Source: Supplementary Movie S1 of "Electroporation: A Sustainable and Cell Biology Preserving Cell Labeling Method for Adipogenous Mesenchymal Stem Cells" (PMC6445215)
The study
The authors compare ways of labelling primary human mesenchymal stem cells from fat tissue (electroporation with an EGFP plasmid or with fluorescent nonsense DNA, and lentiviral transduction) and test how each affects the cells.

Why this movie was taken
It records cells electroporated with pEGFP-N1 (EGFP under the CMV promoter) during selection in complete medium with 200 µg/mL G418 bisulfate; in the protocol, selection ran from day 3 to day 17 after electroporation. Green is EGFP made by the cells; cells without EGFP would not show in this channel. Single panel, live cells, incubator microscope, 40x objective, no scale bar. The legend says one image every 2 min, but the printed clock (2015-10-01, 16:38:56 to 21:35:00) and 297 frames give about 1 min per frame, about 4 h 56 min in all.

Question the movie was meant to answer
What do EGFP-labelled cells look like and do over several hours under selection, and how does their green signal behave?

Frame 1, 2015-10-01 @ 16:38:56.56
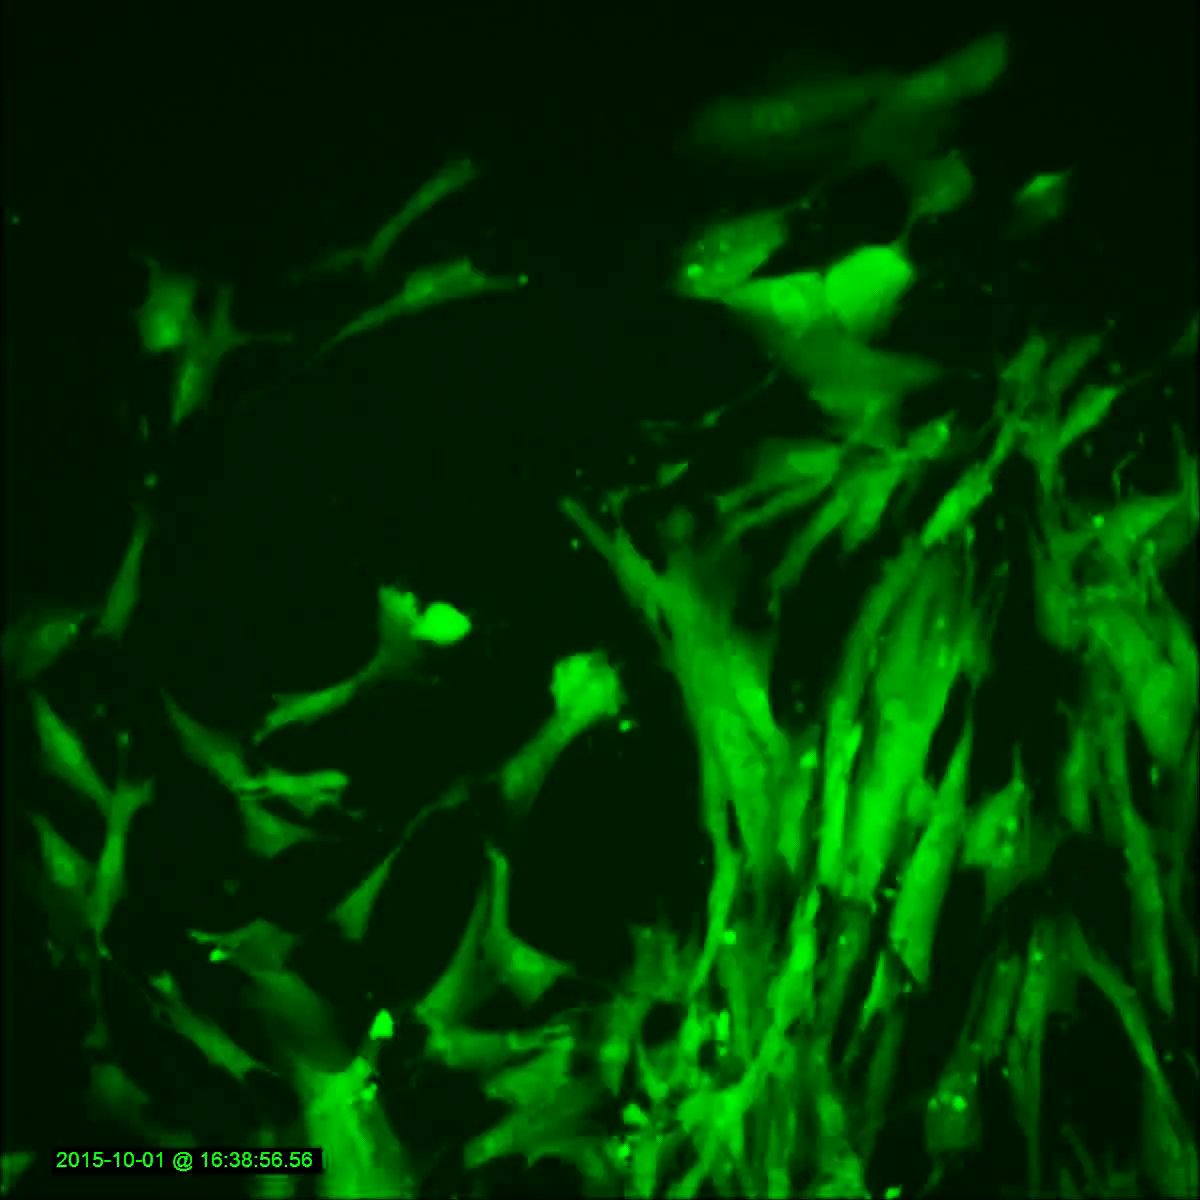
These are human fat-derived mesenchymal stem cells: adherent, fibroblast-like cells that crawl by extending protrusions, gripping the substrate through integrin adhesions and pulling up the rear with actomyosin. Electroporation delivered pEGFP-N1, whose CMV promoter drives EGFP and whose separate neomycin-resistance gene inactivates G418. Without enough resistance enzyme, G418 disrupts translation on cytosolic ribosomes and cells die over days, so these five hours sample an ongoing selection. They test whether expressing cells keep their shape, motility and signal.

At the start, many cells hold enough EGFP to reveal their whole bodies, as expected for a soluble protein that fills the cytoplasm and nucleus. Expression and cell thickness both affect brightness, so the differences between cells cannot be read as promoter activity alone. On one side, long spindle cells lie in parallel, overlapping bundles, the alignment typical of crowded fibroblastic cells; elsewhere, sparser cells are spread into spindles and triangles with thin processes, so most look attached and polarized. A few are compact and very bright, including one beside a spread cell and one bulbous cell on a tapering stalk. They could be dividing, retracting or dying; small bright fragments suggest some cell damage. Dark gaps may hold unlabelled cells.

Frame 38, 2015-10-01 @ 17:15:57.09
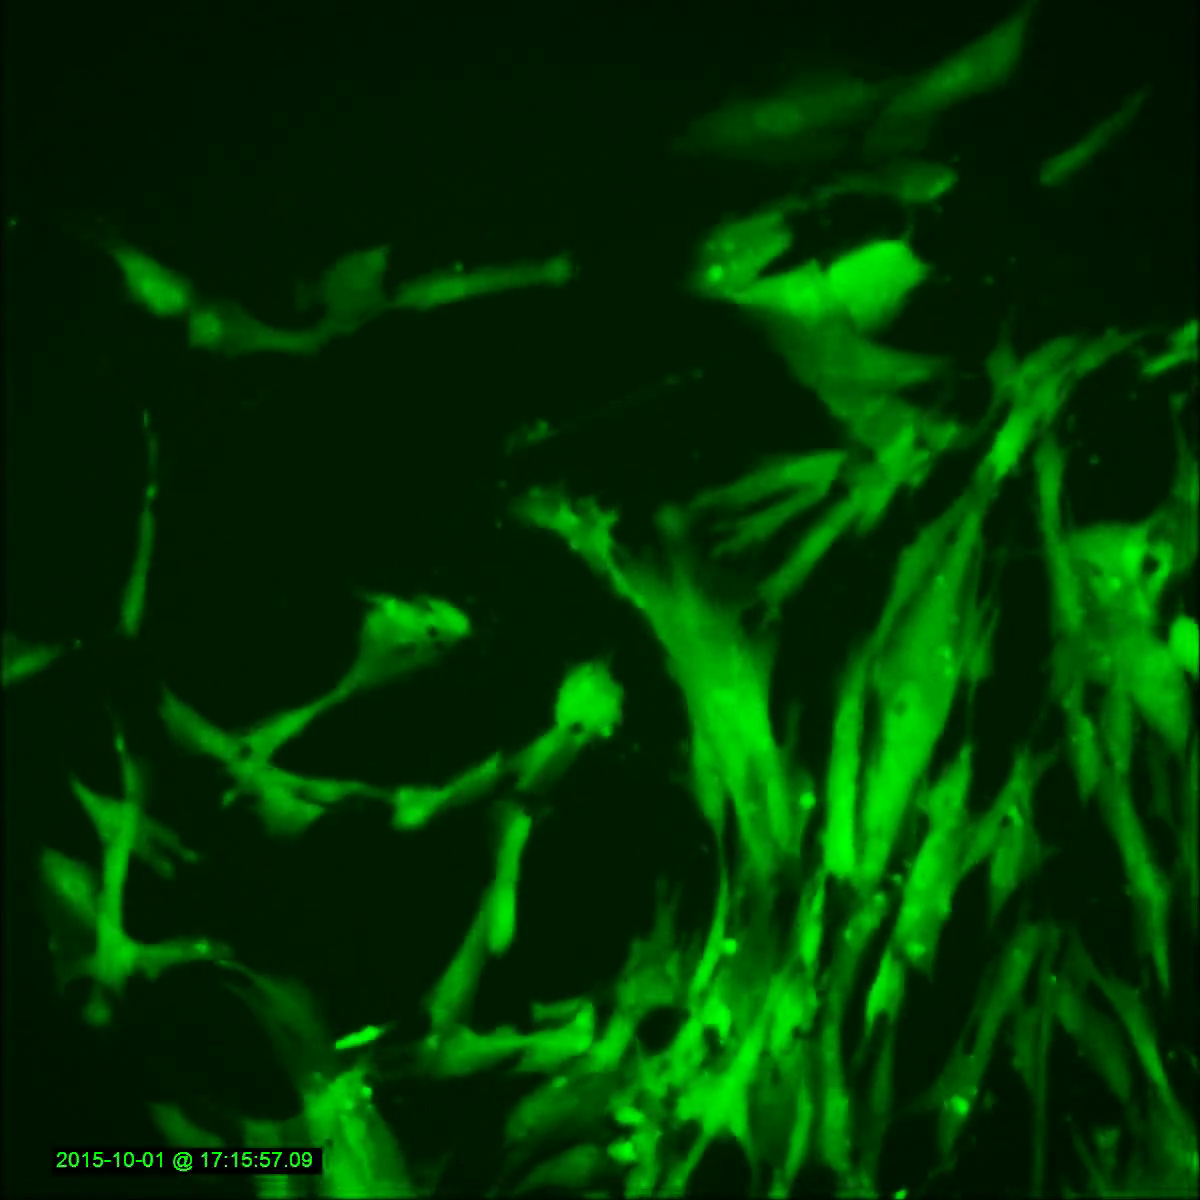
The sparse cells are actively crawling and remodelling, so expressing EGFP under G418 has not stopped their motility over these 37 minutes. Below the bulbous cell, a spindle cell draws its long rear up toward its front while a neighbour's process reaches it, linking several cells into a chain; this looks like actomyosin-driven tail retraction after adhesions release. Nearby, a triangular cell folds its broad flank into a narrow spindle. At the edge of the dense bundle, a cell tip widens into a ragged protrusion over open substrate, while the bundle stays aligned.

The compact bright cell beside the spread cell most likely divides. It is rounded until about 16:47, lengthens by 16:50, pinches at its middle by 16:53 and forms two similar-sized bodies by 16:55, which flatten and dim against the spread cell by about 17:04 and remain separated by a small gap. Cytokinesis and respreading explain this constriction into near-equal halves better than reattachment of one rounded cell, although DNA is unlabelled. The dimming probably reflects thinning rather than EGFP loss. The bulbous cell keeps its shape, making mitosis less likely there. EGFP persists in most cells.

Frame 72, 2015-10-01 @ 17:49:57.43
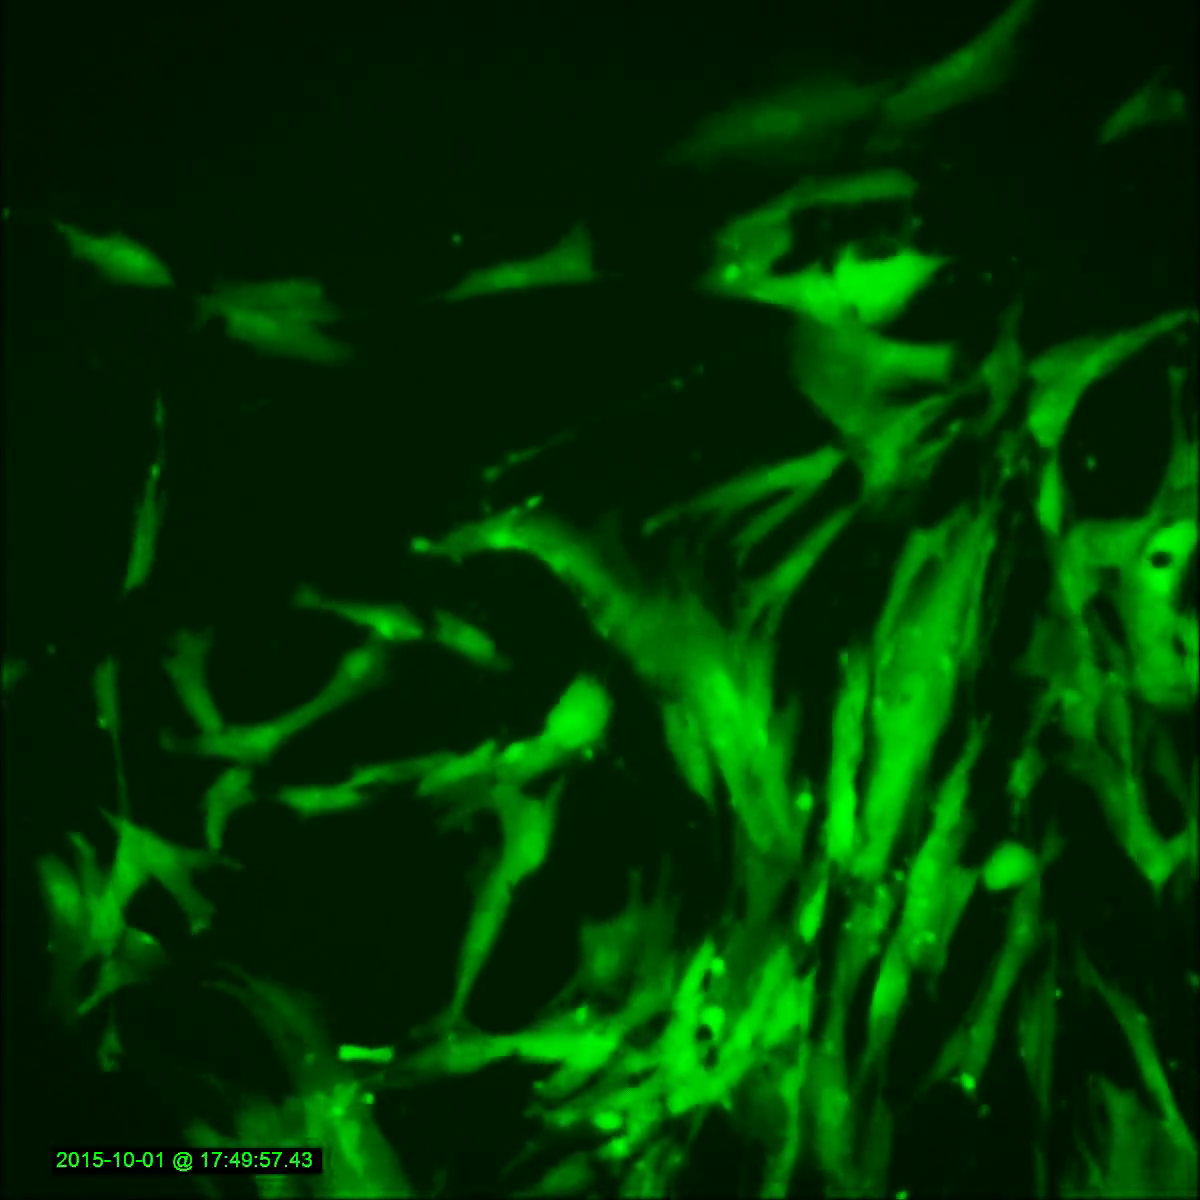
The sparse cells are now breaking their contacts, so the chain noted earlier was a transient meeting of motile cells. At the end of the chain away from the bulbous cell, the crowded junction comes apart over the second half of the interval, and gaps open between spindles; the upper-left trio separates too. Contact inhibition of locomotion, known in other fibroblastic cells, could drive such partings by suppressing protrusion at the contact, but ordinary tail retraction would look similar.

The two bodies left by the 16:55 division now become spindles. They lie on the broad end of the spread cell beside which the mother had rounded; as that cell draws back, each daughter lengthens, and by about 17:38 a clear gap lies between them. Two lasting, similar-sized cells strengthen the reading of that event as cytokinesis.

Contacts also form: a spindle below the chain spreads a fan-shaped end against it, with a thinning tail behind. At the bundle edge, the ragged front narrows into a long, curved form still joined to the bundle.

Within the bundle, a small spindle-shaped cell rounds up and brightens between about 17:28 and 17:36, then stays round. It may be entering mitosis or detaching; division or fragmentation would separate these. EGFP shows no general loss.

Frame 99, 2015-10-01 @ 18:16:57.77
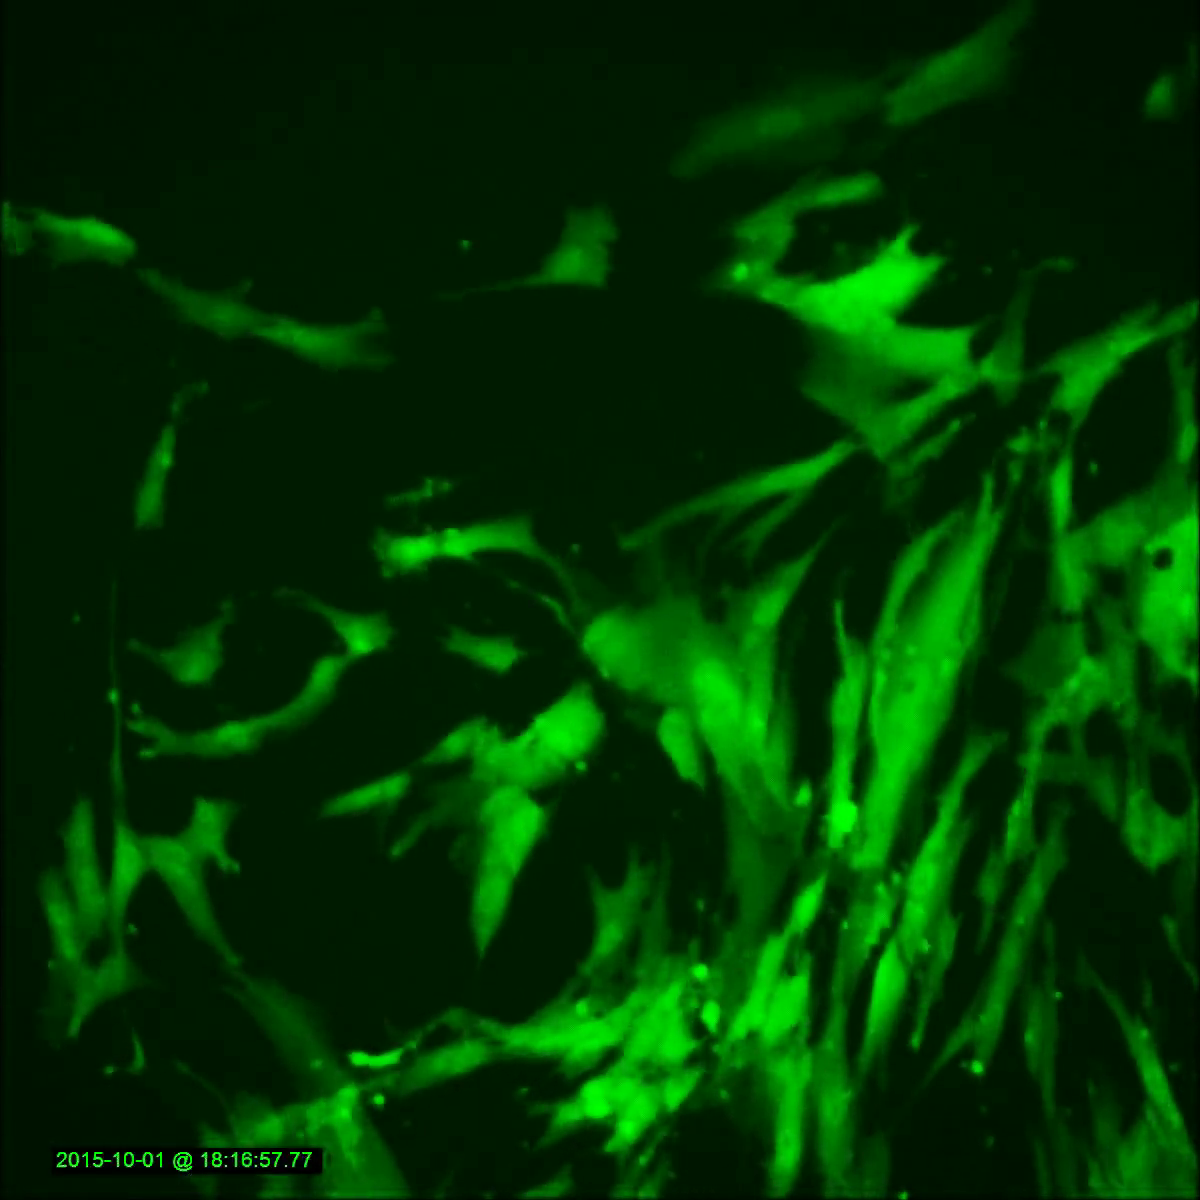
A cell in the bundle divides, which settles the fate of the rounded cell noted there. Round until about 17:50, it becomes two-lobed by 17:52 and forms two separate bodies by 17:54, which flatten, dim and lengthen among their neighbours by about 18:10. This orderly sequence of rounding, one cleft and respreading fits cytokinesis rather than fragmentation, though DNA is unlabelled.

The sparse cells keep crawling, and several finish pulling up their rears. The spindle below the bulbous cell thins its tail to a thread, loses the visible link to the cells beneath by about 18:13, and gathers into a broad wedge against the chain, as expected when contractile force overcomes rear adhesions. A cell higher up likewise compacts ahead of a fine trailing fibre.

At the bundle edge, the curved form separates as a cell of its own: its front widens and advances while only thin strands tie it to the bundle. In the upper-left group, two overlapping bodies slide apart into an end-to-end line; no rounding precedes this, so it is separation, not division.

The bulbous cell spreads into a broader, ragged-edged body, which argues against imminent death. EGFP persists throughout.

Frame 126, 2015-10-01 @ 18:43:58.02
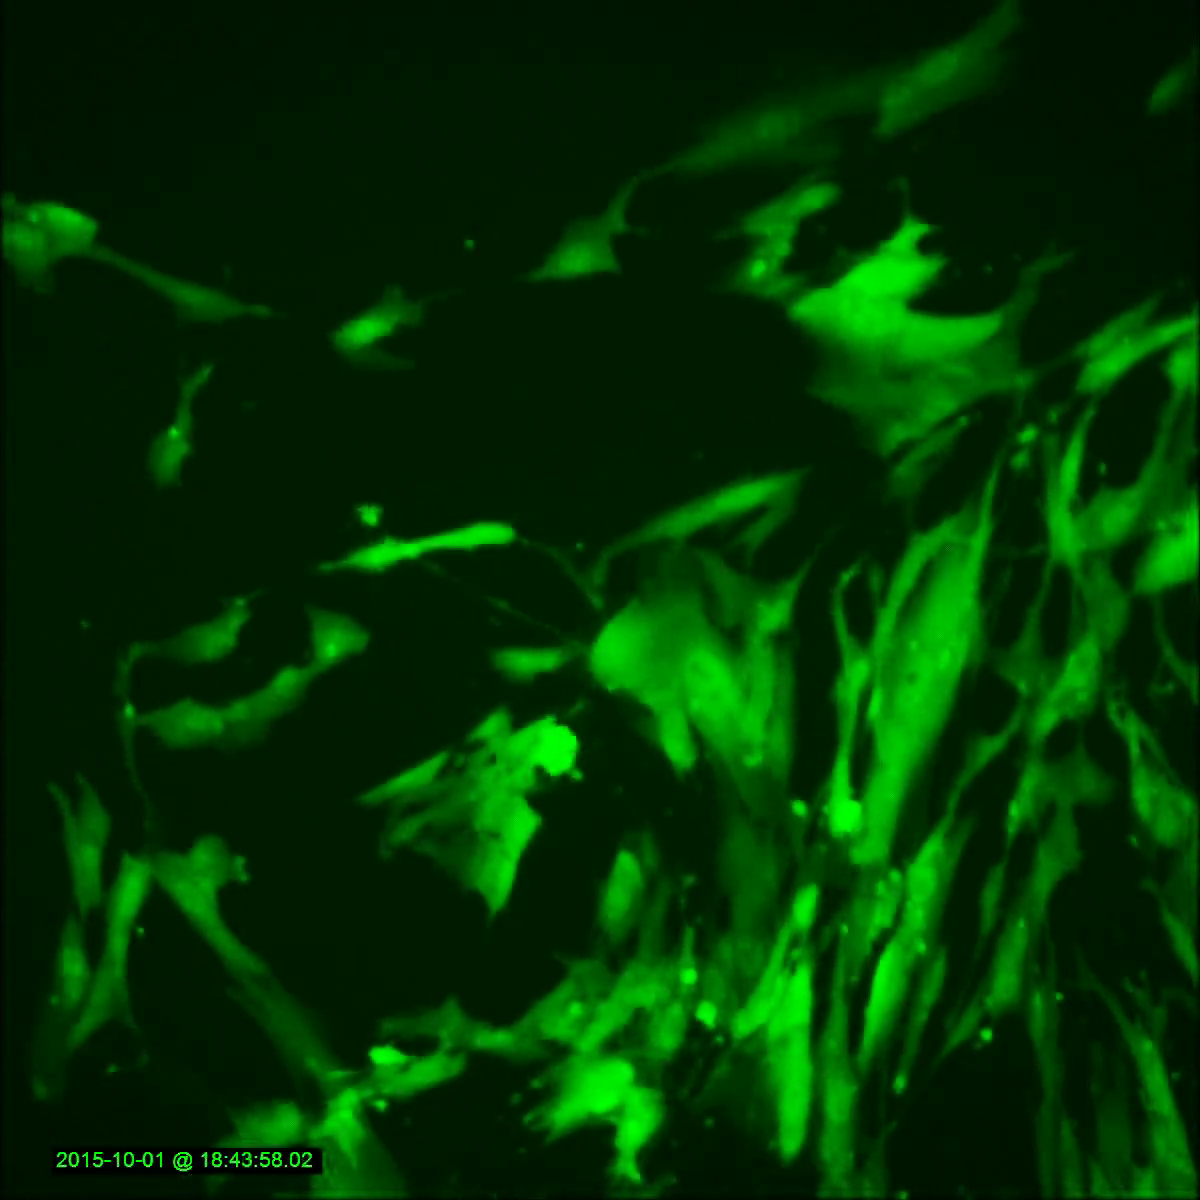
The bulbous cell abruptly contracts while its neighbours keep crawling. Little changes there until about 18:35; then its broad body turns knobbly by 18:38 and gathers, by 18:43, into a compact, bright, bleb-like lobe with thin, gapped cytoplasm behind. Strong actomyosin contraction with loss of adhesion probably drives this, and the brightening likely reflects thickening rather than new EGFP. Mitotic entry, retraction or early apoptosis all remain possible; the irregular outline makes orderly mitotic rounding less convincing. The retained EGFP argues against gross membrane rupture so far.

Beside it, the wedge-shaped cell pulls in its pointed tail while a thin sheet spreads between it and the spindle next to it, so rear retraction and protrusion proceed together. The cell that crawled out of the bundle edge, ragged earlier, narrows into a smooth, bright spindle still tied back by fine strands. Within the bundle, one spindle gathers its lower end into a bright, rounded knob by 18:43, which could be retraction, a large bleb or an overlapping rounded cell.

In the upper-left line, the end cell shortens and separates by about 18:38, whereas the wedge with the fine trailing fibre gains a thin link to a neighbour. EGFP persists across most cells.

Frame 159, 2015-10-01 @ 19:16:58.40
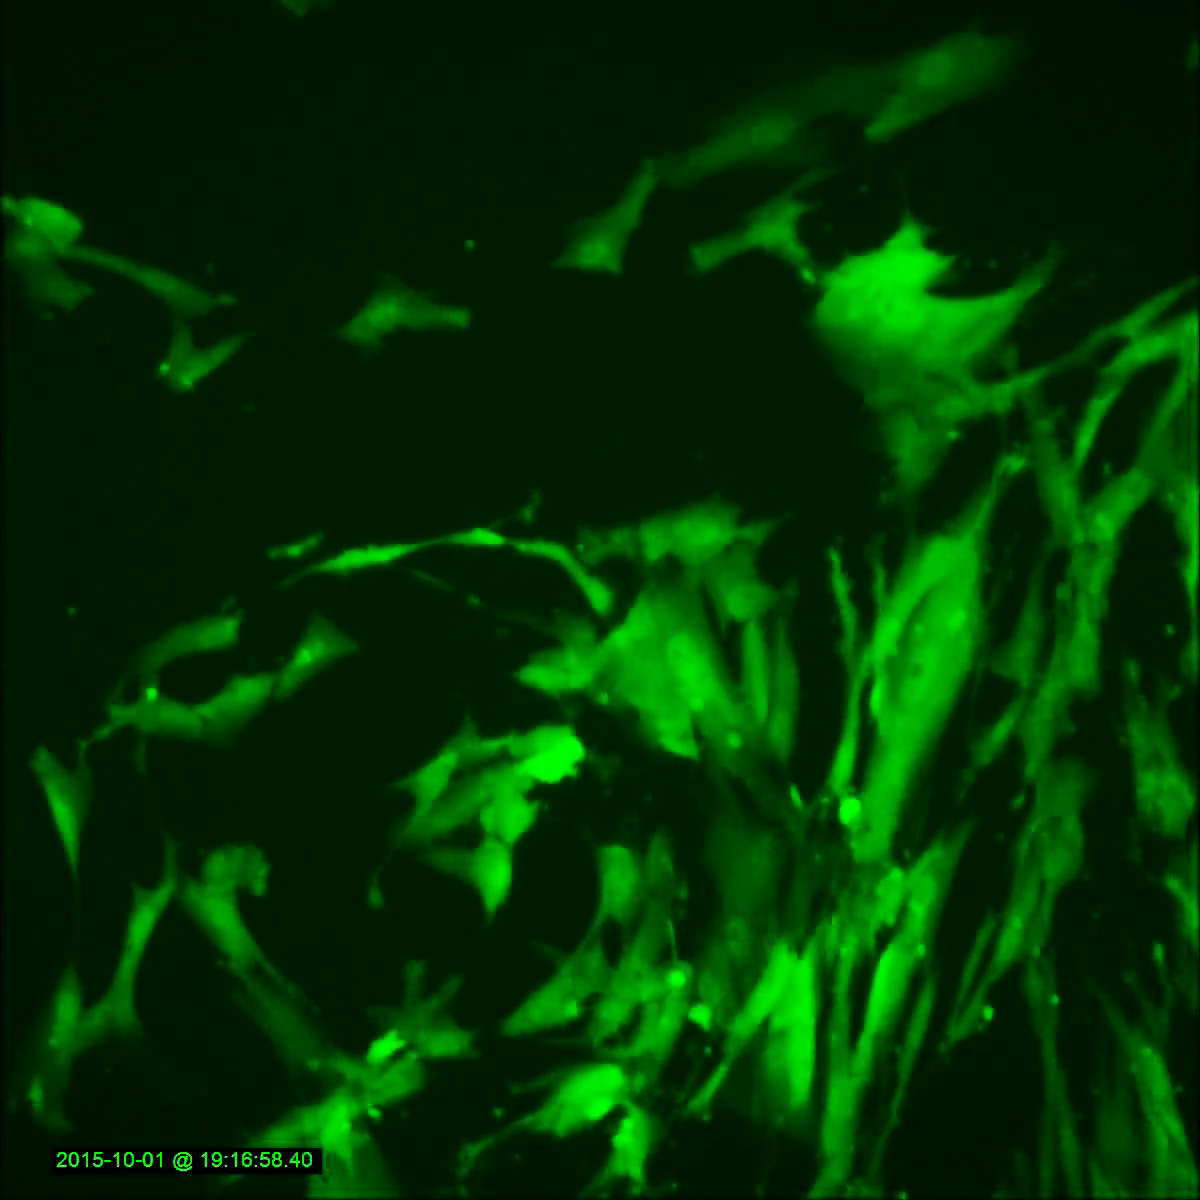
One spindle cell beside the spread cluster shifts EGFP-filled cytoplasm along an existing thin process, while the rest of its body stays behind. Its bright, swollen end holds its place until about 19:06 as the fibre fills, then shrinks, and by 19:17 a bulge sits against the flat neighbour with a thinned strand behind. Myosin-driven contraction behind a lasting contact could squeeze cytoplasm forward in this way; crawling by a second cell overlapping the fibre is also possible.

The blebbed cell keeps its compact lobe without visibly dividing or fragmenting, while the thin cytoplasm behind it gathers into separate arms. This leans further from mitosis toward retraction, though early apoptosis remains open. Just below, a constriction appears between two bodies that had overlapped, and the lower one becomes compact and pointed.

In the bundle, the spindle with the rounded knob draws away from it, leaving a bright ball joined only by a narrow neck by about 19:10, as if its rear were being pinched off.

The large spread cell draws one margin of its veil-like sheet inward, leaving a tapered tongue, and a long process from the bundle now bridges to it. On the sparse side, a long tether between cells thins to a barely visible thread, while a small cell moves up toward the upper-left pair and becomes V-shaped. EGFP persists, so selection has not halted this remodelling.

